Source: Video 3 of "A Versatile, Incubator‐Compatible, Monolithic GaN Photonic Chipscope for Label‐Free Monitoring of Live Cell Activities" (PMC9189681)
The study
The authors build a small gallium nitride chip that reads refractive index changes of cells on its surface as a photocurrent, combined with a mini-DIC microscope. They test it on cell adhesion, responses to drugs and other chemicals, and immune cell differentiation.

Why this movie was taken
It is a separate fluorescence experiment, run for comparison with the chip's photocurrent recordings of thrombin-treated cells. NIH 3T3 mouse fibroblasts were grown for 24 h on a confocal dish, loaded with the calcium indicator Fluo-3 (green, brighter when calcium rises) and filmed on a Zeiss fluorescence microscope after a low dose of thrombin, a serine protease (2 U/mL in the matching chip experiment). Single panel. The methods appear to give one image per minute, but whether this applies to every distinct frame here is unsure. There is no printed clock or scale bar, and the exact moment of thrombin addition is not marked.

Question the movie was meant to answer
Does calcium inside 3T3 cells change after low-dose thrombin, and if so, how and over what time course?

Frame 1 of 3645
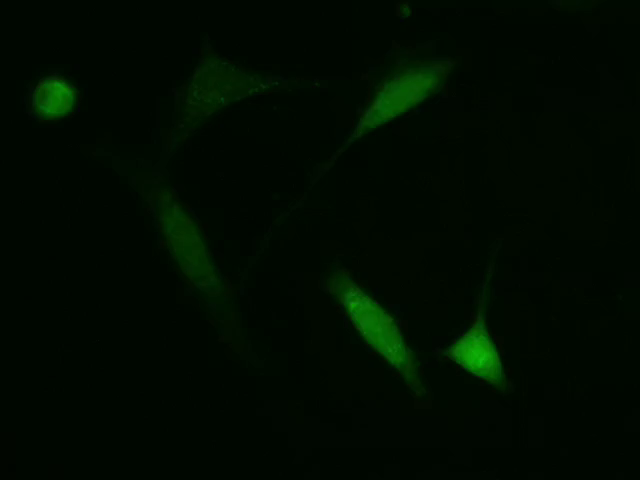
These NIH 3T3 fibroblasts hold a small, changeable pool of free calcium in their cytosol, which Fluo-3 reports by brightening when it binds the ion. At rest, fibroblast pumps export calcium or load it into the endoplasmic reticulum, keeping cytosolic levels near 100 nM. In other work, thrombin cleaves the receptor PAR1, whose exposed end acts as its own ligand; Gq and phospholipase C then make IP3, which opens calcium channels on the reticulum, and entry across the plasma membrane can prolong the rise. The experiment asks whether a low thrombin dose triggers this here, and how fast.

Most cells are attached and polarised, with spindle or triangular bodies drawn into thin processes; one is round, so poorly attached, dividing or dying. Their signals already differ: the two lower spindle and triangular cells and the upper spindle cell are bright, while two neighbours are dim. Because Fluo-3 is read at a single wavelength, this could reflect dye loading or cell thickness as much as calcium, so each cell must serve as its own baseline. Fine puncta in the dimmest, triangular cell are probably dye trapped in organelles. Whether thrombin has already arrived cannot be told from this frame.

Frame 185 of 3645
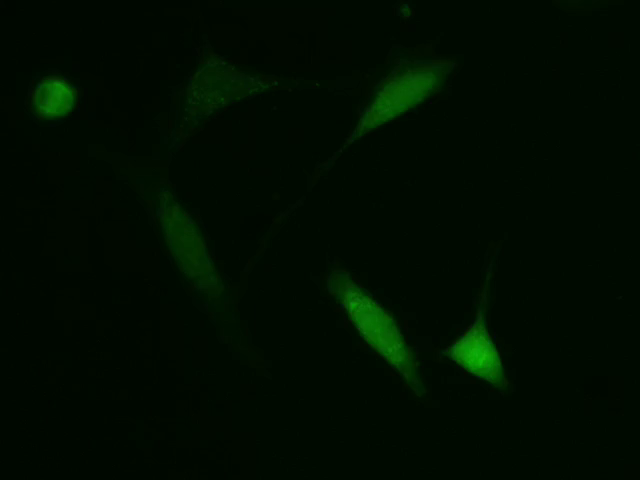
The fibroblasts hold their calcium steady over this interval. Each cell keeps its own Fluo-3 level, with no flash, oscillation or wave passing between neighbours, and the bright spindle and triangular cells stay bright beside the two dim ones. Pumps and leaks are therefore probably still in balance, giving a usable baseline for each cell. In other fibroblasts, IP3-driven release typically appears within seconds to a minute of receptor activation, so either thrombin has not yet reached these cells or its effect is too small to see; the unmarked addition time leaves both open.

The cells also keep their outlines and long processes, so there is no sign of the Rho-driven contraction that thrombin can cause through G12/13. The puncta in the dim triangular cell stay nearly in place. Organelles usually shift over minutes, so little real time may have passed here, and this calm should not be read as a prolonged lack of response.

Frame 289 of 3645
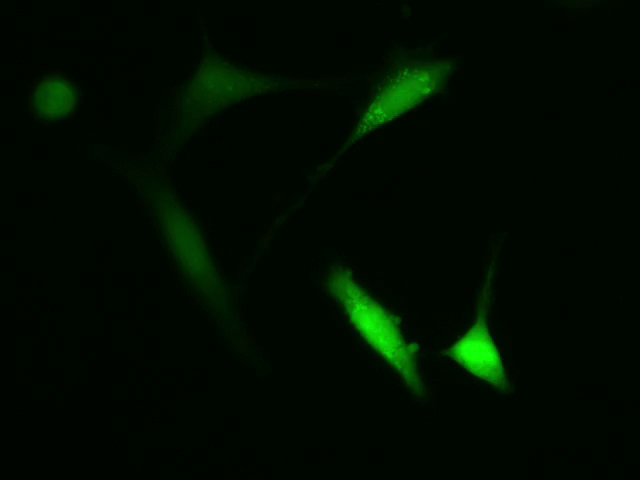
The fibroblasts have now raised cytosolic calcium, just after a caption marks thrombin loading, so the addition is marked after all. Fluo-3 stays level until loading, then is higher in the next image: about twofold in the lower spindle cell, about 1.7-fold in the lower triangular, upper spindle and dim triangular cells, and 1.35-fold in the dim spindle cell. The dim triangular cell therefore gains little absolute signal but, against its own baseline, responds about as well as its bright neighbours; clipping in the lower triangular cell hides part of its rise. PAR1-driven, IP3-gated release is the probable source, but so abrupt a jump may hide a recording gap, so the delay cannot be measured. The round cell dims by a fifth, so the rise is not a general gain change. The dim triangular cell loses its sharp puncta while the upper spindle cell gains them. Focus therefore probably shifted during addition, and the puncta are not clear evidence of calcium release sites.

The lower spindle cell also grows small rounded blebs along its edge. Calcium-calmodulin and Rho signalling may be raising myosin tension, pushing cytoplasm out where membrane detaches from cortex, though addition stress could do the same. The long processes remain attached, so there is no wholesale retraction.

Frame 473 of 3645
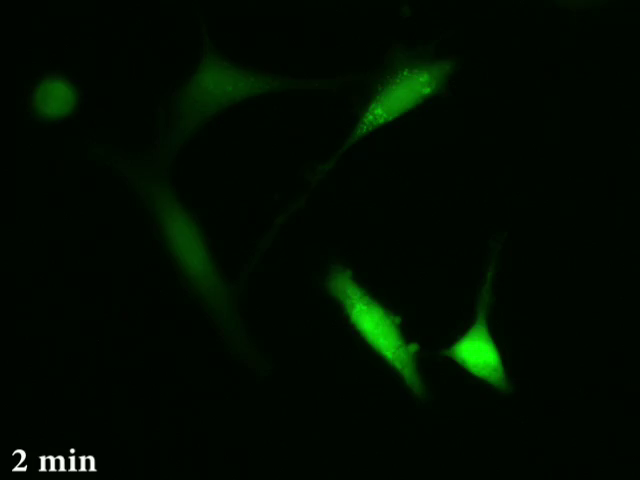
The fibroblasts hold their raised calcium through the first two minutes, now timed by an on-screen clock that probably counts from thrombin loading. Fluo-3 in the lower spindle and triangular cells stays near the level reached after addition, while the dim pair and the round cell stay flat or fade very slightly. In other fibroblasts, the store-release spike usually peaks and falls within a minute or so, so a lasting plateau would suggest that calcium entry, perhaps through STIM-Orai channels opened by store depletion, is balancing the pumps. Minute-spaced images could miss a brief spike, and part of the step may still be the focus shift, so this remains tentative. Near-saturated signal in the triangular cell could also hide small changes.

The blebs on the lower spindle cell persist at the same sites with little change. Active blebs often retract within a minute or two, so these are probably slow or stalled, and refocusing may have revealed some of them. Long processes stay anchored, so no strong contraction has followed.

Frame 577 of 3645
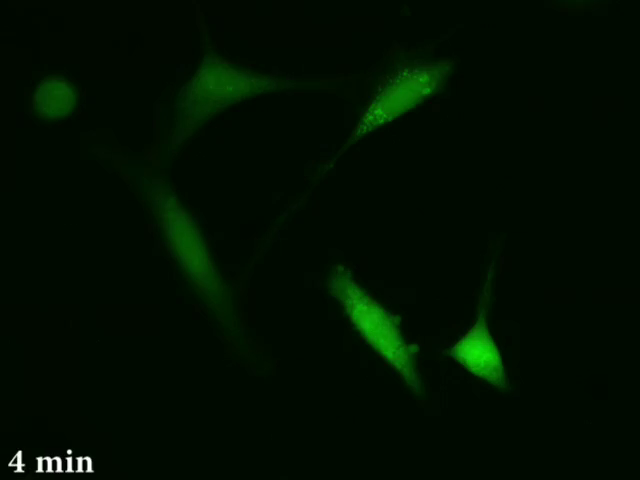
The fibroblasts now diverge: the bright cells lower their cytosolic calcium while the dim pair raises it further. Between the 2 and 3 min images, Fluo-3 drops by about a quarter in the lower spindle cell and a fifth in the lower triangular cell, losing roughly half the early gain, with a smaller fall in the upper spindle cell and only a little more loss by 4 min. This weakens a plateau sustained by calcium entry in those cells. After store release in other fibroblasts, SERCA pumps refill the reticulum while plasma-membrane pumps export calcium, which would fit.

Over the same minute the dim triangular cell climbs from about 1.75 to 2.1 times its baseline and the dim spindle cell from 1.35 to 1.6. These cells may activate PAR1 or empty their stores more slowly, or rely more on entry. A refocus toward them or a display change could add to the step, since the background lifts too, but uniform bleaching or gain cannot move cells in opposite directions.

The blebs on the lower spindle cell stay at the same sites while its signal falls, so their persistence does not closely track bulk calcium. Cell bodies and long processes show no strong contraction.

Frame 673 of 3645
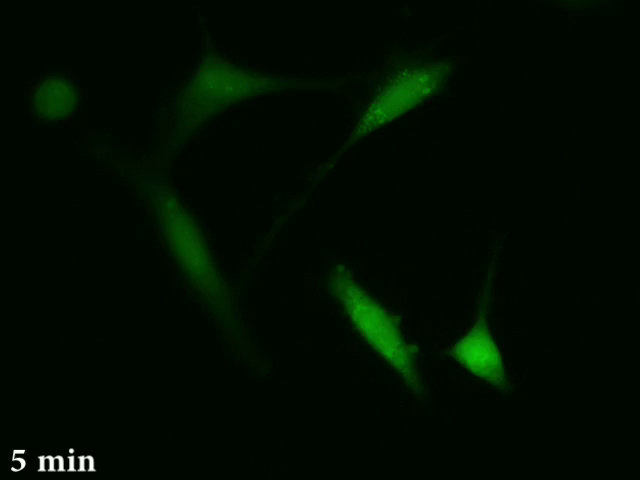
The bright fibroblasts are still clearing calcium, with another clear step at 5 min. Fluo-3 stays level through the rest of the 4 min image, then falls about 10% in the lower spindle and upper spindle cells and 15% in the lower triangular cell, leaving the triangular cell only about 11% above its baseline and the lower spindle cell about 30% above. SERCA and plasma-membrane pumps therefore probably still outpace leak and any remaining entry. The dim pair loses only 3 to 4% and remains well above baseline, so uniform bleaching or display scaling explains little of the step in the bright cells. The round cell loses about as much as they do without having shown a rise, so dye loss can also be cell-specific. No cell shows a new spike, so there is no sign of oscillations at this sampling, though brief ones could fall between minute-spaced images.

The upper spindle cell's puncta look weaker and slightly rearranged, which fits organelle drift or a small focus change rather than local calcium release. Blebs on the lower spindle cell remain at the same sites, and all long processes stay anchored, so strong contraction still has not developed.

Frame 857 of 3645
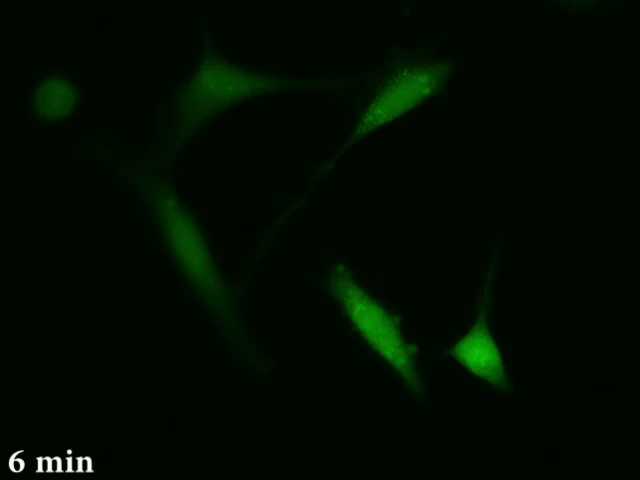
The fibroblasts pass from 5 to 6 min with only a small, shared fade, so the fast part of the response in the bright cells appears to be over. Fluo-3 slips about 5 to 6% in the bright cells and the dim pair alike and about 10% in the round cell, so bleaching or dye loss explains this step about as well as continued pumping into the reticulum and out of the cell. The lower triangular cell is now within about 5% of its starting level, while the dim triangular cell is still almost twice, and the dim spindle cell about 1.5 times, theirs. In the dim pair, entry and leak may still nearly match the pumps, or focus changed at addition may inflate the difference; a single-wavelength dye cannot separate these.

No cell fires a second rise, which would fit a single response with receptors desensitising: in other work, thrombin-activated PAR1 is phosphorylated and shut off by beta-arrestin 1 (PMC13091039). The lower spindle cell keeps its blebs at the same sites over another minute, strengthening the view that they are stalled rather than cycling, and all long processes remain anchored.

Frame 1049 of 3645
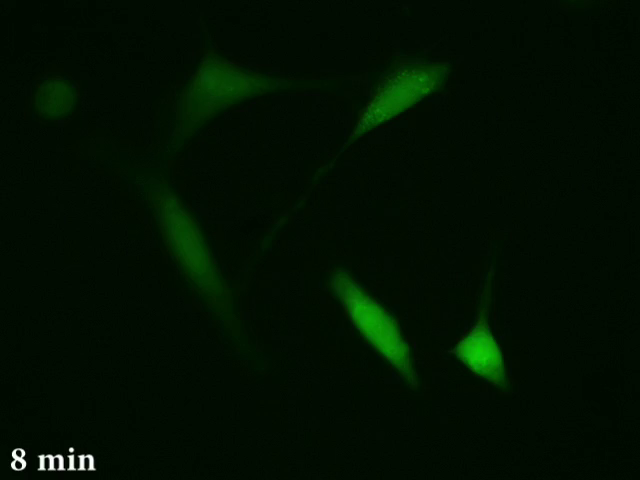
The two lower fibroblasts begin to draw in. The lower spindle cell takes its blebs back, shrinking them by 7 min and losing them by 8 min, and shortens by about 6% as its lower tip retracts. The lower triangular cell's fine extension toward it fades from view by 7 min and the corner behind it narrows. Bleb retraction normally follows when a new actin cortex forms under the bare membrane and is pulled in, typically over 1 to 2 min (PMC4632591), so these blebs were not permanently stalled but lasted unusually long. Myosin tension pulling in weakly anchored edges could also explain the shortening. The focal plane probably moved too, because the upper spindle cell's process sharpens while its puncta become finer, so some detail may have left focus.

The lower spindle and triangular cells brighten 6 to 7% in their bodies by 8 min, but their signal summed over the whole cell is nearly level, so compaction or refocusing is likelier than a renewed calcium rise. The round cell loses over a third of its signal while the dim pair fades slightly; so selective a loss is more than shared bleaching and may mean dye leak from a failing cell. The other long processes stay anchored.

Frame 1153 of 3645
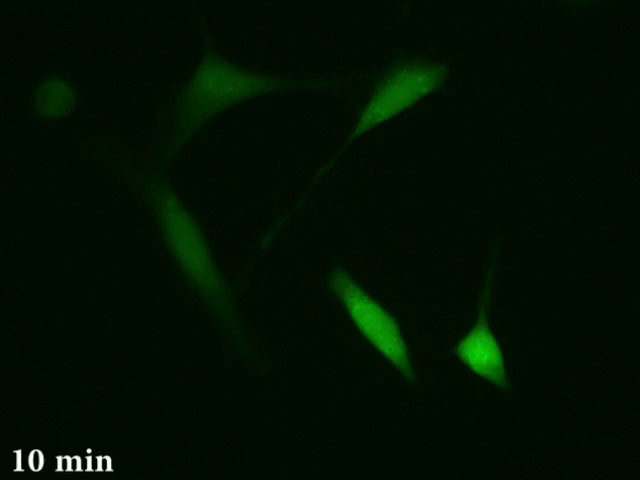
The bright fibroblasts hold the level reached at 8 min rather than firing a second response. Through 9 and 10 min Fluo-3 in the body of the lower triangular cell is level once background is allowed for, and the lower spindle and upper spindle cells lose only a few percent. A steady level fits pumps matching leak, and the small step at 8 min is better explained by compaction or refocusing than by renewed calcium entry or release. Focus did move again: the upper spindle cell's puncta soften while fine texture sharpens in the lower spindle cell.

Both lower cells keep drawing in slowly. The lower spindle cell's lower tip retracts a little further, and the lower triangular cell's pointed corner facing it fades to almost nothing, while their opposite ends stay in place. This one-sided change fits release of weakly anchored edges under cortical tension.

The refocused lower spindle cell shows a smooth, bright central oval, probably its nucleus, flanked by granular cytoplasm. Fluo-3 commonly enters nuclei, and organelles break up the cytosolic signal, so this need not mean higher nuclear calcium. Its edge stays free of blebs despite the new focus, which favours real retraction.

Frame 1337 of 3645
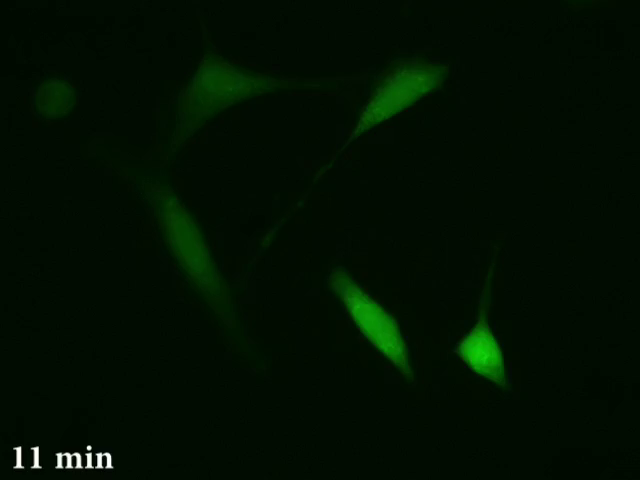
The fibroblasts hold calcium almost level from 10 to 11 min, with no spike, wave or new rise in any cell. Fluo-3 in the lower spindle and triangular cells stays within a very small drift of its previous level, now roughly 10% above baseline, while the dim pair loses only 2 to 4% and stays clearly above its own. SERCA and plasma-membrane pumps are therefore probably matching leak and any remaining entry, with recovery further along in the bright cells than in the dim ones. Minute spacing could hide brief oscillations, and slow dye loss could mask a remaining elevation.

The lower spindle cell keeps its smooth, bleb-free edge and its length, and its probable nucleus stays visible in much the same focus, so bleb retraction looks lasting. The upper spindle cell's long process is becoming beaded: a distal swelling now stands out as the stretches beside it thin. Since focus hardly changes, this is probably a real redistribution of cytoplasm or organelles, as when tension or loss of cytoskeleton lets a thin tube bead. The process remains extended, as does that of the lower triangular cell, so their far attachments still hold.

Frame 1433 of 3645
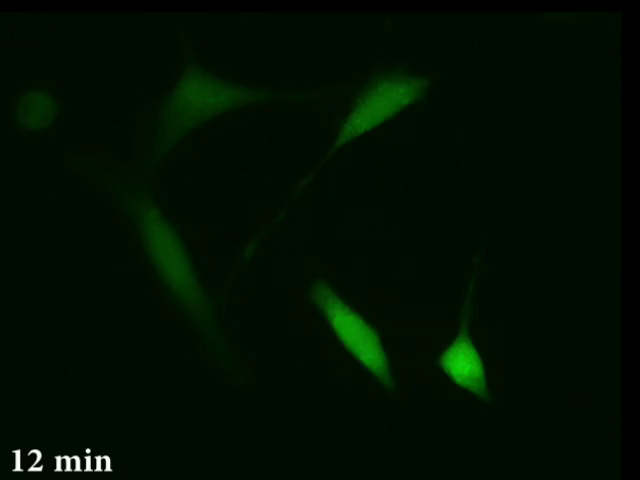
The fibroblasts still hold calcium close to the level they have kept since the early response decayed, with no second rise by 12 min. Fluo-3 in the lower spindle and triangular cells is nearly level or very slightly lower, and the dim triangular cell and round cell look a little fainter. Such a small loss fits slow bleaching or dye leak at least as well as continued pumping by SERCA and the plasma membrane, so it cannot show whether calcium has fully returned to rest.

All the cells shift together by the same amount and keep their spacing, so this is the field being moved or realigned, not migration or contraction. The lower spindle cell stays free of blebs, and the long processes remain extended. The distal swelling on the upper spindle cell's process holds its signal while the process around it becomes fainter, so it stands out more: the process is still beading rather than losing calcium locally. The lower triangular cell has by now drawn in its corner facing the spindle cell, leaving a rounder body on that side.

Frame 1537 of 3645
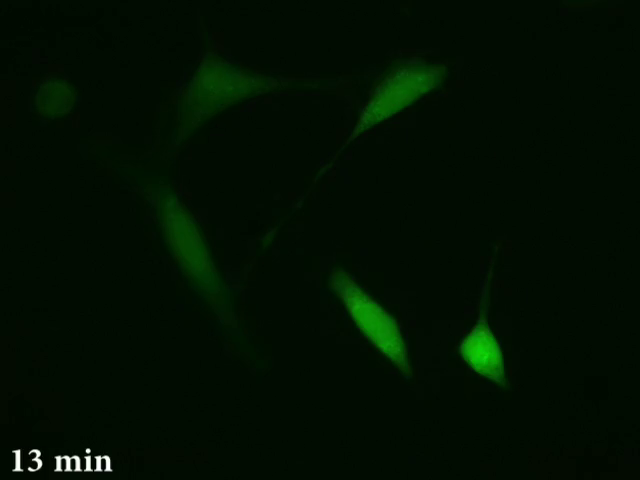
The fibroblasts go from 12 to 13 min without a new calcium rise, still in the slow, quiet phase that followed the early response. Fluo-3 is slightly lower in the lower spindle cell and marginally fainter in the dim triangular cell, while the lower triangular cell stays close to level. A loss this small could be the last calcium being pumped into the reticulum and out of the cell, but slow bleaching or dye leak would look the same.

The lower spindle cell remains free of blebs, its probable nucleus stays distinct from the granular cytoplasm, and its length is almost unchanged, so the retraction of its lower tip has nearly stopped. The upper spindle cell's process keeps its distal swelling in place, with little change in focus, which supports beading of the process itself rather than a passing optical effect. All the cells again shift together, keeping their spacing and extended processes, so this is the field returning to its earlier alignment and not cell movement.

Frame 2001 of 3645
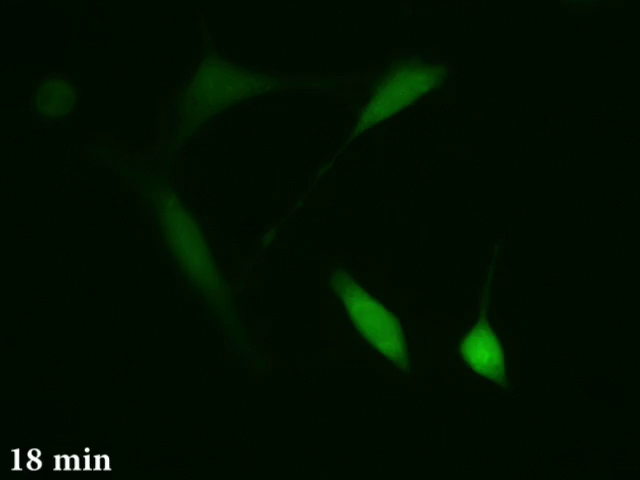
The lower spindle fibroblast slowly widens between 13 and 18 min while calcium stays quiet. Its body broadens by roughly 13%, mostly along the side facing the triangular cell, while its lower tip draws back only slightly further; most of its shortening had already happened. It therefore becomes plumper, gradually and clearly by 16 min. Rho-kinase-driven myosin tension can pile cytoplasm into a shortened body; local spreading of the margin or slight swelling would look similar. Focus alone is unlikely, because the neighbouring triangular cell shows little change in outline over the same minutes and keeps its long process. The cause may not be thrombin.

Fluo-3 shows no new spike. The dim pair fades by about 12 to 15% and the upper spindle cell by about 9%, as bleaching or dye loss would produce, though slow calcium clearance in the dim pair is also possible. Shape change without a calcium rise would fit Rho signalling that can outlast the calcium transient. The lower spindle cell's granules and nuclear border also blur, probably through flattening, thickening or a small focus drift.

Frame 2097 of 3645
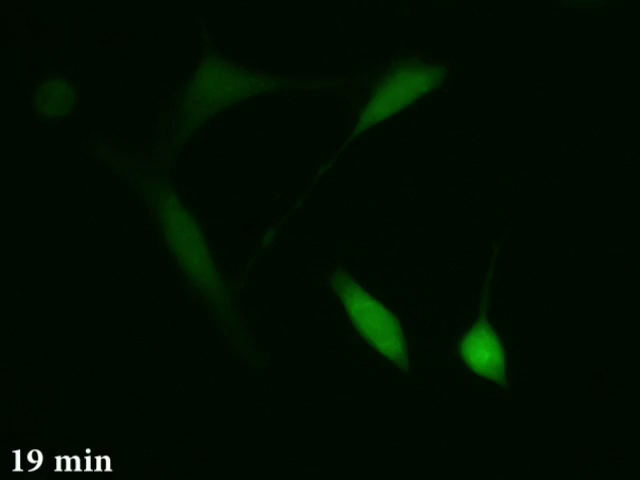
The fibroblasts show no new calcium response from 18 to 19 min. Fluo-3 fades slightly in all the spread cells, including the dim pair, and no cell flashes or passes a wave to a neighbour. A loss shared by cells that responded very differently to thrombin fits bleaching, dye leak or display scaling better than a coordinated calcium fall. Pumps and leaks are probably close to balance, although a dimming single-wavelength dye cannot confirm a return to rest.

The lower spindle cell keeps its shorter, plumper form with little further widening and without drawing in its ends. The neighbouring triangular cell's body becomes slightly broader and rounder as its bright centre dims, while its signal summed over the whole cell hardly changes, so a thinner or more evenly spread body is a likelier cause than a calcium fall. It and the upper spindle cell keep their long processes, so no end has been pulled free.

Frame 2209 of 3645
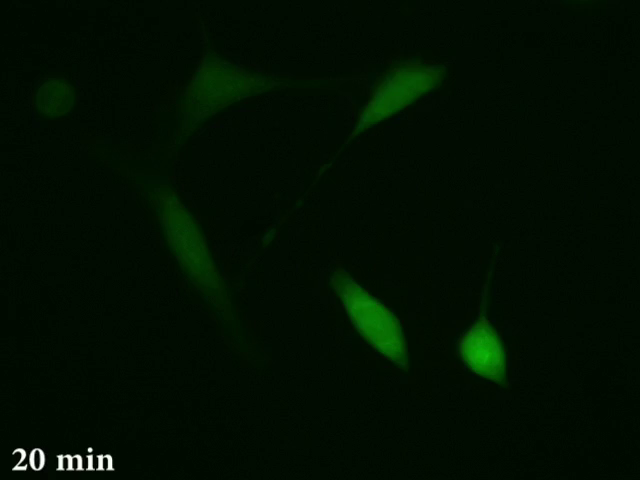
The fibroblasts go from 19 to 20 min with no visible calcium event: Fluo-3 stays level or fades very slightly in each cell, with no flash or wave passing between neighbours. Calcium pumping and leak are therefore probably still close to balance, and any remaining fade is small enough to be bleaching or dye loss. With one image per minute, brief oscillations could still be missed.

The lower spindle cell keeps its shorter, plumper outline for a second minute, free of blebs and with both ends in place. Its earlier shape change seems to have settled into a new balance between cortical tension and adhesion, rather than being the start of continuing retraction. The lower triangular cell likewise keeps its rounder body, and it and the upper spindle cell keep their long processes, so neither cell retracts further in this minute. A brighter patch persists in the triangular cell's body, where thickness or dye distribution is as likely a cause as locally higher calcium.

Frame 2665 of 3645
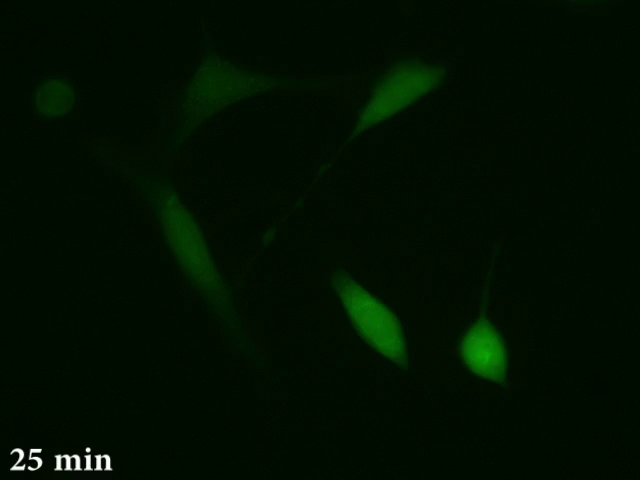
The fibroblasts spend 20 to 25 min in a slow decline of Fluo-3 signal, with no new calcium spike, oscillation or wave between neighbours. The two lower cells and the upper spindle cell lose about 7 to 10%, and the dim triangular cell falls back to about its starting level by 23 to 24 min, while the dim spindle cell and the round cell stay nearly level. The dim triangular cell's return fits slow clearance of calcium. However, bleaching contributes, since the bright cells are now below their own baselines, and dye export varies between cells, so recovery to resting calcium is still not shown.

The lower spindle cell keeps its plumper, bleb-free form for five more minutes. The lower triangular cell's body continues to round, and the upper spindle cell's body starts to broaden, so slow shape change involves several cells. The long processes stay anchored, though fainter. Fine puncta become visible in the dim triangular cell and at the upper end of its dim spindle neighbour. With no matching rise in the cell bodies, these are probably organelle-trapped dye revealed by falling cytosolic signal or slight refocusing, rather than local calcium release.

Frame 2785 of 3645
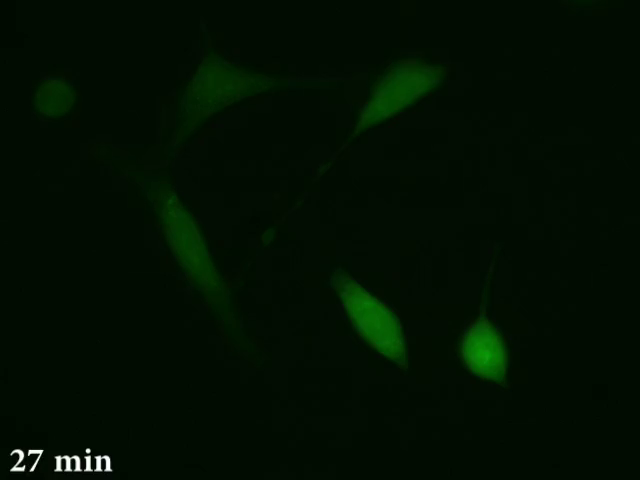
The bright fibroblasts continue their slow loss of Fluo-3 signal from 25 to 27 min, with no spike or wave in any cell. The lower spindle and triangular bodies dim by about 7%, mostly at the 26 min step, as expected from bleaching or dye export, though a last trickle of calcium pumping would look much the same. The dim triangular cell instead brightens by about 9%; a slight focus shift or a small slow calcium rise could do this, while bleaching could not.

The upper spindle cell changes shape: its broad end bulges outward, most clearly on the side away from its process, and its body widens by about 7%. Its signal falls as it widens, so spreading, slight swelling or a move out of focus could all contribute, with no calcium rise to drive it. The triangular cell's central bright patch softens without an outline change. The puncta at the upper end of the dim spindle cell stay in place for two minutes, which favours organelle-trapped dye over brief release events. The processes stay anchored, and the plump lower spindle cell contracts no further.

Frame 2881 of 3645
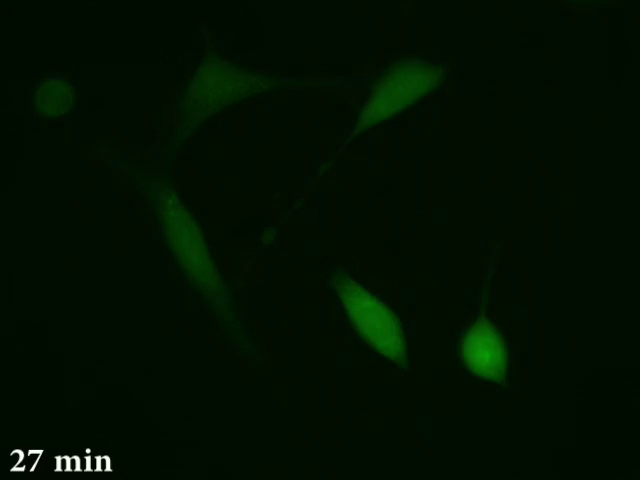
The fibroblasts show no change in calcium or shape that can be trusted here: the clock stays at 27 min, so this is still the same time point and adds no evidence about recovery. Fluo-3 holds level in the lower spindle and triangular cells, with no flash or wave. The upper spindle cell and the dim pair look marginally fainter, but a difference this small within one displayed minute is more likely from video encoding than from pumps removing calcium or dye leaving the cell.

The upper spindle cell keeps its long process and the swellings along it in place, and the puncta at the upper end of the dim spindle cell also stay put. Those puncta persist without brightening, as expected if they are organelle-trapped dye, but a repeated image would look the same, so it does not strengthen that reading.

